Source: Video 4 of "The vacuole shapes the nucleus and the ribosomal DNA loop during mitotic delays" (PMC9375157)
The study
The authors examine how the ribosomal DNA (rDNA) array on chromosome XII and the nucleus are shaped in budding yeast (Saccharomyces cerevisiae) held before anaphase (mid-M), mostly with nocodazole, a drug that depolymerizes microtubules. Earlier work had shown that the rDNA can form a loop in this arrest.

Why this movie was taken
It is part of the basic description of the rDNA in living arrested cells. The strain carries Net1-GFP, which marks the rDNA, and Hta2-mCherry, a histone H2A that marks the bulk of the chromatin. Nocodazole-arrested cells were spread at high density on a slide and filmed by widefield epifluorescence. Panels, left to right: bright field; Net1-GFP (green); Hta2-mCherry (shown in yellow); merge of Net1 (green) and Hta2 (red), with five nuclei numbered 1 to 5. Nuclei may lie at different angles to the viewer. One frame every 10 s, 59 frames; the printed clock (min:s) runs from 00:00 to 09:40. Scale bar 5 µm.

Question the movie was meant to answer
What does the rDNA look like in each numbered nucleus relative to the bulk chromatin, and what, if anything, happens to its shape, length and position over time?

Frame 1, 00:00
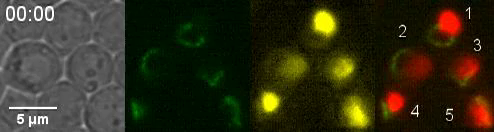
In budding yeast, the rDNA is a long tandem array on the right arm of chromosome XII, known from other work to be roughly 100 to 200 copies of a 9 kb repeat. It organizes the nucleolus, usually against the nuclear envelope, which stays closed throughout mitosis. Net1 binds the array and holds the phosphatase Cdc14 there until anaphase, so Net1-GFP traces the rDNA, while Hta2-mCherry reports the remaining chromatin. Nocodazole removes the spindle, and the checkpoint normally keeps sister chromatids cohesed. Any reshaping over these ten minutes should therefore not depend on spindle pulling, and the movie tests how stable the array's layout is.

At the start the rDNA is already extended into thin, beaded threads, mostly set beside the bulk chromatin. In nucleus 1 it bows out from a compact histone mass as a nearly closed loop around a histone-poor space. In nucleus 2 it forms an arc standing clear of the main mass, with only weak histone signal between. Nucleus 3 carries a bent, V-shaped thread along one edge, one arm sharp and the other faint and diffuse; nucleus 4 carries a short bar at its side, and nucleus 5 an elongated strand along its mass. These could be one looped structure seen from different angles, or genuinely different conformations; nucleus 2's dim, diffuse Hta2 may simply be out of focus.

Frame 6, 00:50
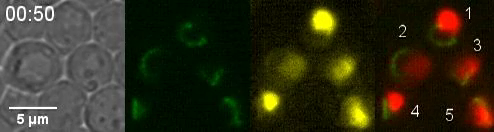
The rDNA holds its layout in all five nuclei over these 50 seconds. Nucleus 1 keeps its open loop beside the compact histone mass, nucleus 2 keeps its arc, and the threads in 3, 4 and 5 stay on the same sides of their chromatin. The beads and bends of the Net1 threads, most noticeably the V in nucleus 3, shift slightly from frame to frame, but without a consistent direction. That fits local thermal jiggling of a flexible chromatin fibre, or small focus changes, rather than folding or shortening.

In nucleus 1 a faint Hta2 haze spreads from the mass out to about where the Net1 loop runs, so some histone reaches the loop, probably including that on the repeats themselves. The space inside the loop need not be nucleoplasm: in other work on this arrest the nucleus becomes ring-like and a vacuole occupies the space under the rDNA loop (PMC10298490), and out-of-focus light could supply the haze there. Such persistence without a spindle shows that spindle pulling is not needed to keep the array extended. Its flanking chromosome arms and the shape of the envelope around it may hold it, though the movie cannot show either.

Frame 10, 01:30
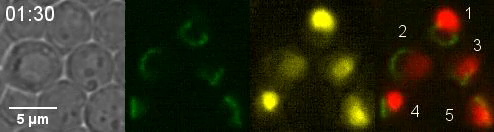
The rDNA again holds its arrangement in every nucleus, so after a minute and a half without a spindle there is no sign of the array condensing, retracting or changing side. In nucleus 1 the loop has edged about 0.3 µm sideways relative to its compact histone mass since the start, while keeping its size and its opening toward that mass. A small tilt or rocking of the nucleus explains this better than remodelling of the fibre. In nucleus 3 the sharp arm of the V stays distinct and the other remains faint, which fits a thread that runs partly out of the focal plane. No Hta2 mass elongates or splits, as expected if the cells remain held before anaphase.

In nucleus 1 the open side of the Net1 loop keeps facing the histone mass, with both ends running up to it. This would fit the unique sequences flanking the array, one side leading to the centromere and the other to the telomere, being packed within the bulk chromatin while the repeats bow outward between them. Those flanks are unlabelled, so this remains an inference.

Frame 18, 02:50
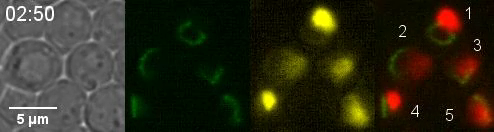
The rDNA keeps its layout in all five nuclei, now for almost three minutes, but in nucleus 1 the loop as a whole moves slightly. The Net1 loop drifts back by 0.2 to 0.3 µm relative to the compact histone mass, undoing most of its earlier sideways shift, without opening, shortening or losing its place beside the mass. Such back-and-forth movement suggests that the nucleus rocks or deforms a little, rather than that the array is being drawn to a new site. With spindle microtubules presumably absent, thermal motion or nudging by the cytoplasm would be enough to cause this. The faint Hta2 signal still extends out to the loop, but it cannot show whether nucleoplasm or another organelle fills the space inside.

In nucleus 5 the Net1 strand is seen as a bow rounding one end of the chromatin, so it may be a loop viewed obliquely. Its Hta2 becomes dimmer and more diffuse, more likely from focus drift or bleaching than decompaction, and Hta2 in nucleus 3 dims as well. The V in nucleus 3 keeps the same shape.

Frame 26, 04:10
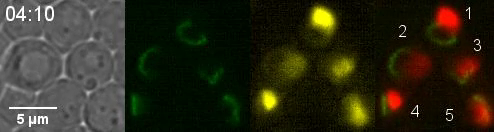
The rDNA still holds its layout in all five nuclei beyond four minutes, with no sustained shortening or change of side. In nucleus 1 the Net1 loop flexes slightly and the bead at one end brightens and fades between frames, while the loop stays open toward the histone mass. The V in nucleus 3 changes only in sharpness. Meanwhile granules in that cell's cytoplasm rearrange, so the stable rDNA does not simply reflect an immobile cell.

The space beside an arc deserves a second look. In the cell of nucleus 2 the Net1 arc roughly follows the border of a smooth, round body visible in bright field, probably a vacuole. In other work on this arrest, vacuoles sit under the rDNA loop and the envelope can form a ladle around them (PMC10298490). The nucleus here could therefore be bent around the body, carrying the array along its envelope, and the same could apply to the gap inside nucleus 1's loop. Without an envelope or vacuole marker, this movie cannot confirm it.

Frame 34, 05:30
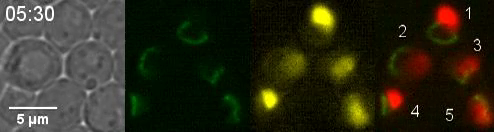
The rDNA keeps its layout in all five nuclei past five and a half minutes, including nucleus 1's open loop and nucleus 2's separate arc. In nucleus 3 the sharp arm of the V stays a distinct rod while the other arm stays faint and diffuse, with only small changes in focus and no sign of folding into a compact patch.

Because each nucleus keeps its own shape, these are unlikely to be snapshots of one form that interconverts freely within minutes. They are either durable conformations or one conformation held at different angles.

The loop in nucleus 1 measures about 5 µm in projection and has not measurably shortened. If it contains the whole array, roughly 0.9 to 1.8 Mb per chromatid, the fibre is some 60 to 120 times shorter than naked DNA. The rDNA is therefore long on the scale of the nucleus yet substantially compacted. Nucleosomes must contribute, and other work found condensin and cohesin essential for reshaping the array from a puff into a loop (PMC6721496); none of these is tested here.

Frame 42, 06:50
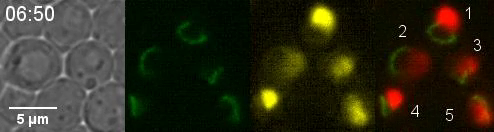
The rDNA again keeps its layout in all five nuclei, now for almost seven minutes. Nucleus 1's loop and nucleus 2's arc flex only slightly, nucleus 3's bent thread wavers in sharpness without folding up, and the strand in 5 stays along its chromatin. In nucleus 4 the bar, straight for most of the film so far, begins to tilt against its chromatin, probably because this nucleus is starting to turn. Granules still move through the cytoplasm around nucleus 3, so these cells are not simply immobilized.

In nucleus 2, weak Hta2 signal reaches from the dim mass to the Net1 arc, so the array probably follows the rim of the same nucleus. The dim mass itself overlaps the smooth round body seen in bright field. Chromatin lying above or below a vacuole would produce both that overlap and the diffuse signal, which fits the vacuole reading, but the body could instead be the nucleus itself. Without an envelope or vacuole marker, both remain possible.

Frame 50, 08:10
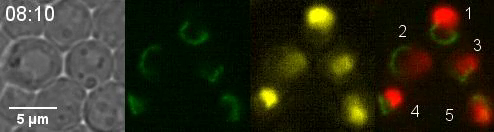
The rDNA keeps its general form in all five nuclei past eight minutes, but nuclei 1 and 4 begin to turn. In nucleus 1 the compact Hta2 mass shifts by about 0.3 µm and the Net1 loop by 0.1 to 0.2 µm in roughly the opposite direction, and both rotate in the same sense, the loop by about 10°. The loop neither closes nor shortens, and its open side still faces the chromatin. Opposite shifts with a shared rotation are what a nucleus turning as a unit about a point between loop and mass would give, and fit less well with a loop swinging on its flanks past a stationary mass.

In nucleus 4 the bar tilts further, and a second, shorter limb comes into view at one end, with the total Net1 signal little changed. A bent thread being turned toward the viewer explains this more simply than a fibre growing longer. Nucleus 3's V wavers without changing form, while granules keep rearranging in the surrounding cytoplasm.

Each array appears as a single thread, although the chromosomes should already be replicated. Cohesed sister arrays lying side by side would look this way, but widefield optics could not resolve sisters closer than about 0.25 µm, so this does not demonstrate cohesion.

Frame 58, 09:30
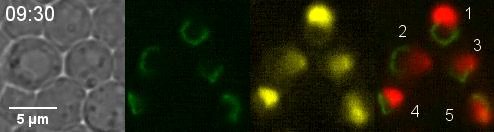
The rDNA nears the end of the film close to how it began, each array keeping its side and general form for nine and a half minutes. Nucleus 1's loop and its compact Hta2 mass have now turned together by nearly 20° compared with 06:50, which makes the loop's two arms rise more evenly toward the mass; its bend sharpens and rounds between frames. The projected loop length stays near 5 µm throughout, so this is a change of orientation rather than condensation. Nucleus 3's V stays along its edge. The loop is therefore a lasting state of the arrested nucleus on this timescale, though how it forms lies outside this movie.

In nucleus 4 the thread has continued to turn into view: a foot now bends from the end of the bar back toward the chromatin, leaving a small gap between, while the Hta2 mass changes its orientation. The straight bar of earlier minutes was thus probably a small loop seen nearly edge-on. In nucleus 2 the Hta2 signal is strongest away from the arc and weak toward it, resembling nucleus 1. Together with nucleus 5's hook, this favours one looped organization viewed at different angles, but a single focal plane cannot exclude genuinely shorter arrays, and a vacuole may fill the gaps.

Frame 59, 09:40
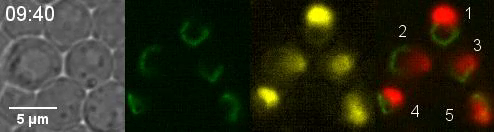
The rDNA does not change its layout in these last ten seconds: nucleus 1 keeps its loop open toward the compact Hta2 mass, nucleus 2 its arc, and the other three their strands on the same sides of the chromatin. In nucleus 4 the Hta2 mass looks slightly more elongated, but a change this small between two frames is probably a tilt or slight deformation of the nucleus, and nothing suggests the chromatin is starting to separate. Its Net1 strand again encloses a narrow gap, which strengthens the reading of a small loop seen obliquely.

Over the whole film, the array flexes locally and some nuclei turn, while nucleus 1's loop length and each array's side of the chromatin persist. The array's own compaction, its flanking arms and an envelope shaped around a vacuole could all contribute. Anchoring to the envelope is less certain, since in other work the nuclear envelope tether of the rDNA (CLIP/cohibin) was not needed for the loop (PMC10298490). The film shows that this state lasts about ten minutes without establishing what maintains it, and whether all five nuclei share one loop would need optical sections and an envelope or vacuole marker.

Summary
In these yeast cells, held before anaphase with nocodazole, Net1 traces the rDNA as a thin, beaded thread set beside or bowed away from the bulk chromatin. It is already extended at 00:00 and stays so to 09:40. In nucleus 1 the loop opens toward a compact Hta2 mass and keeps a projected length near 5 µm. It shifts sideways by about 0.3 µm by 01:40, returns by about 03:00, and after 06:50 turns together with its chromatin by nearly 20°, without closing or measurably shortening. Nucleus 2 keeps its arc, nucleus 3 a bent thread with one sharp and one faint arm, and nucleus 5 a hooked strand. Nucleus 4's straight bar begins to tilt between 06:00 and 06:50, shows a second limb by 08:10 and encloses a narrow gap by 09:30, probably as the nucleus turns. No chromatin mass divides. Granules move in the cytoplasm around nucleus 3, so at least that cell is not immobile. With the spindle presumably absent, thermal motion or nudging by the cytoplasm probably flexes the threads and turns the nuclei. What holds the array extended is not visible; in other work the loop needs condensin and cohesin (PMC6721496) but not the CLIP/cohibin tether to the envelope (PMC10298490).

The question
The movie answers this partly. It is clear on persistence: from 00:00 through 01:30, 05:30, 08:10 and 09:40, each rDNA array keeps its general form and side of the chromatin, with only bends, tilts and turns. Length is clearest in nucleus 1, where it does not measurably change. Shape is clear in nucleus 1, an open loop beside the Hta2 mass, and in nucleus 2, an arc separated from the brightest chromatin. Nucleus 3 shows a V along one edge and nucleus 5 a hook; nucleus 4's change from bar to probable small loop shows how strongly viewing angle can set the apparent shape. One focal plane cannot show whether all five are the same loop at different angles, nor give true lengths. How the loop forms, and whether it lasts beyond ten minutes, is not shown.

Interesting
1. Faint Hta2 extends to nucleus 1's loop, and a smooth round body overlaps nucleus 2's chromatin and borders its arc. The nucleus probably bends around a vacuole, as other work on this arrest describes a vacuole in the space under the rDNA loop (PMC10298490). This movie cannot exclude a histone-poor nuclear domain; optical sections with envelope and vacuole markers would decide for these cells.

2. Net1 is beaded along the array, and the beads shift; in nucleus 1 the beading varies over time and is weakest in the last minute. Beads could be locally compacted repeats or uneven Net1 binding, but noise and focus could also make them. Confidence is low. Fast optical sectioning with a second rDNA label, with and without condensin inactivation, would test this.

3. Nucleus 1's loop and chromatin mass move in opposite directions after 06:50 but rotate in the same sense, so the nucleus probably turns as a unit rather than the loop swinging on its flanks. The rotation is fairly certain, though the compact mass is nearly round; the cause is not known. Tracking tagged flanking sequences and spindle pole bodies in three dimensions would test this.

